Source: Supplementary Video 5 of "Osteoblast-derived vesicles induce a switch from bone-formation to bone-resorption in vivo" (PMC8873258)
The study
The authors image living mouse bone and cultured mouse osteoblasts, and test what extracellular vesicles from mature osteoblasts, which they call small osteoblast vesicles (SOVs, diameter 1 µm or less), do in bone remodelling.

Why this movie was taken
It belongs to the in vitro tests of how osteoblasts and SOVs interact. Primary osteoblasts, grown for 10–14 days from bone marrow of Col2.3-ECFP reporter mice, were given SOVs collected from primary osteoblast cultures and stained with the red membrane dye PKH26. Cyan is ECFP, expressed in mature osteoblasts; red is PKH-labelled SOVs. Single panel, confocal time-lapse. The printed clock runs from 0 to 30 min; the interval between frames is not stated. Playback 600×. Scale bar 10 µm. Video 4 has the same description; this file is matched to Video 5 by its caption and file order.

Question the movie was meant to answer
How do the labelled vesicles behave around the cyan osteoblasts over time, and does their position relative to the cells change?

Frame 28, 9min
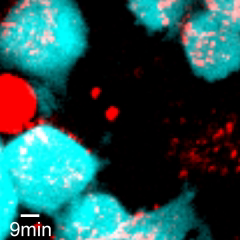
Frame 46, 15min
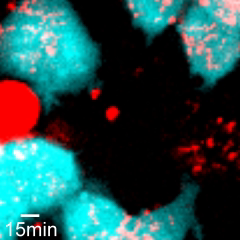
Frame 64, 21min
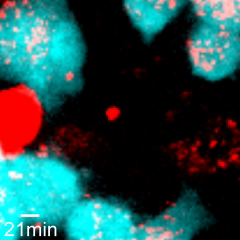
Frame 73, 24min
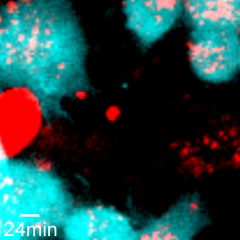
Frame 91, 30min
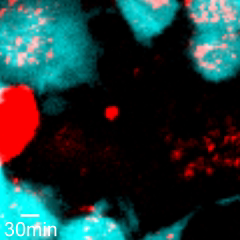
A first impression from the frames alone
A stationary PKH particle moves only after cell contact and may then shuttle in and out on the cell. Seen: the particle stays put until the cell corner reaches it at 15 min. It shifts slightly by 18 min and its place is empty at 21 min, when a similar punctum overlaps ECFP. At 24 min a similar body stands at the cell corner, and at 27 min a broad punctum lies deeper over the cell. The larger neighbour, which no cell visibly reaches, stays fixed. Established: retrograde actin flow can carry surface-bound particles inward. Inference: contact-dependent pulling, possibly with repeated in-and-out transport on the surface before uptake or loss. At about 4.5-5 µm this is probably an aggregate, not one SOV.

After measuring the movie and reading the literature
Bone cell picks up a parked dye particle
A dye-labelled particle sits still until the dim edge of a bone-forming cell reaches it, then leaves its spot while similar spots appear over the cell (1 particle here, 1 more in a sister movie), but in-and-out shuttling is seen in none, because two such spots are present at once when the particle was said to have come back out.

In this culture, red PKH-labelled bodies lie on the dish between ECFP-bright osteoblasts. The reader saw one stay put until a cell corner reached it, then seemingly ride onto the cell, out to its corner and in again. Being parked and then lost at contact holds up for this one particle; shuttling does not.

The tests that would settle it, continuous tracking, 3D, an outside quench, actin inhibitors and a dye-only control, cannot be run on eleven images three minutes apart.

The particle keeps its place to within about 1.6 px from 3 to 15 min, is touched by a dim ruffle at 15 min, has moved 3 px at 18 min and is gone at 21 min. A larger neighbour, never nearer than 22 px to ECFP, does not move, so drift is excluded. Against a strict reading, a 2.2 px step preceded contact, and contact depends on how dim an ECFP edge one accepts.

Afterwards identity fails. At 24 min two bright bodies are present: one at the corner, one over the cell, the latter nearer to the 21-min body. At 27 min one broad body is as wide as two side by side. The shortest links give inward motion plus a second body; one shuttling body needs longer jumps and leaves the other unexplained. The cell also already held many bright bodies, so the 21-min body may not be the original. Red is clipped.

Video 4 gives one cleaner pick-up, without a return while it can be followed. It contradicts "only after contact": the particle stepped 5.9 px while visible ECFP was 20 px away. A dim filopodium could pull it, but an uncontacted neighbour once stepped 6.5 px as well. In Video 3, five of five ECFP vesicles stay parked until a cell covers their site; whether they are then carried is not visible.

The source paper prints the Video 4 event as uptake in Supplementary Fig. S1b. Contact and engulfment of vesicle deposits has been timed in tumour cells, inward carriage along protrusions is known for viruses, and osteoblasts ingest 6 µm beads. Nothing shown here is new.

Two cautions: S1b labels as five-minute steps the images the Video 4 clock spaces by three, and its scale bar makes the same spacing about 2.5-fold smaller than the movie's. Size and speed are therefore uncertain, and dye aggregates remain possible.

Verdict: probable, already reported pick-up (about 0.7); shuttling unlikely (under 0.1).

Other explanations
1. Two bodies at 21-27 min, at least one moving inward (about 0.65). For: two coexist at 24 min; nearest links give an inward path 21-24-27; the 27-min body (area 90, axis 13.9 px) is as wide as two side by side. Against: the second body's place at 21 min is unknown (out of plane, split, or new).
2. One body shuttling in, out and in (about 0.08). For: corner body area 64 lies in the original's range 58-79, the over-cell body (39) does not. Against: needs a 22 px outward and 37 px inward step and leaves the over-cell body unexplained; not seen in Video 4.
3. Original left the plane or floated off and later bodies are unrelated (about 0.25). For: the cell already holds many bright bodies; new bodies turn up in open space in Video 4 at 12, 24, 27 and 30 min. Against: loss follows contact, and the neighbour stays.
4. Drift or splice: rejected by the fixed neighbour.
5. Dye aggregate, not vesicle (compatible with all above): not excluded; no dye-only control found in the passages read.

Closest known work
Nearest: PMC8873258 (source, opened), Fig. S1b and Video 4: same pick-up by the same cells. Left as new: nothing that is shown; only the unproven out-swing.
PMC7190671 (opened): HT1080 cells touch exosome deposits with filopodia, move to them and engulf them, n = 58 events, median 6 min; cites Heusermann 2016. Same: parked deposit, contact, uptake. Differs: tumour cells, pHluorin-CD63.
PMC2518865 (opened): HPV particles ride inward on filopodia at about 2.2 µm/min with actin flow. Differs: virus, thin protrusions.
PMC5063751 (opened): MG-63 osteoblasts phagocytose 6 µm beads over 24 h.
PMC7181839 (opened): zebrafish osteoclast extends a protrusion and engulfs osteoblast vesicles.
PMC12087298 (opened): PKH26 forms non-vesicle particles that cells take up, promoted by protein quenching.
PMC3791455 (search opening only): macrophages lift surface-bound bacteria by filopodium, then lamellipodium.

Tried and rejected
Identity by area, shape or summed red: ambiguous, since red is clipped and areas overlap. Drift: rejected by the fixed neighbour. "Moves only after contact": true within about 2 px here, but Video 4's particle moved first. Newcomer rate in this movie: dominated by speckles of the dark red cell at right, so not used. A third particle at the top of this movie starts at a cell edge, moves with it from the first step, and was not counted as parked. Speed against actin flow: about 5.3 µm/min by the movie bar and clock, but about 1.3-2.1 by the figure's scale and times, so it does not discriminate.

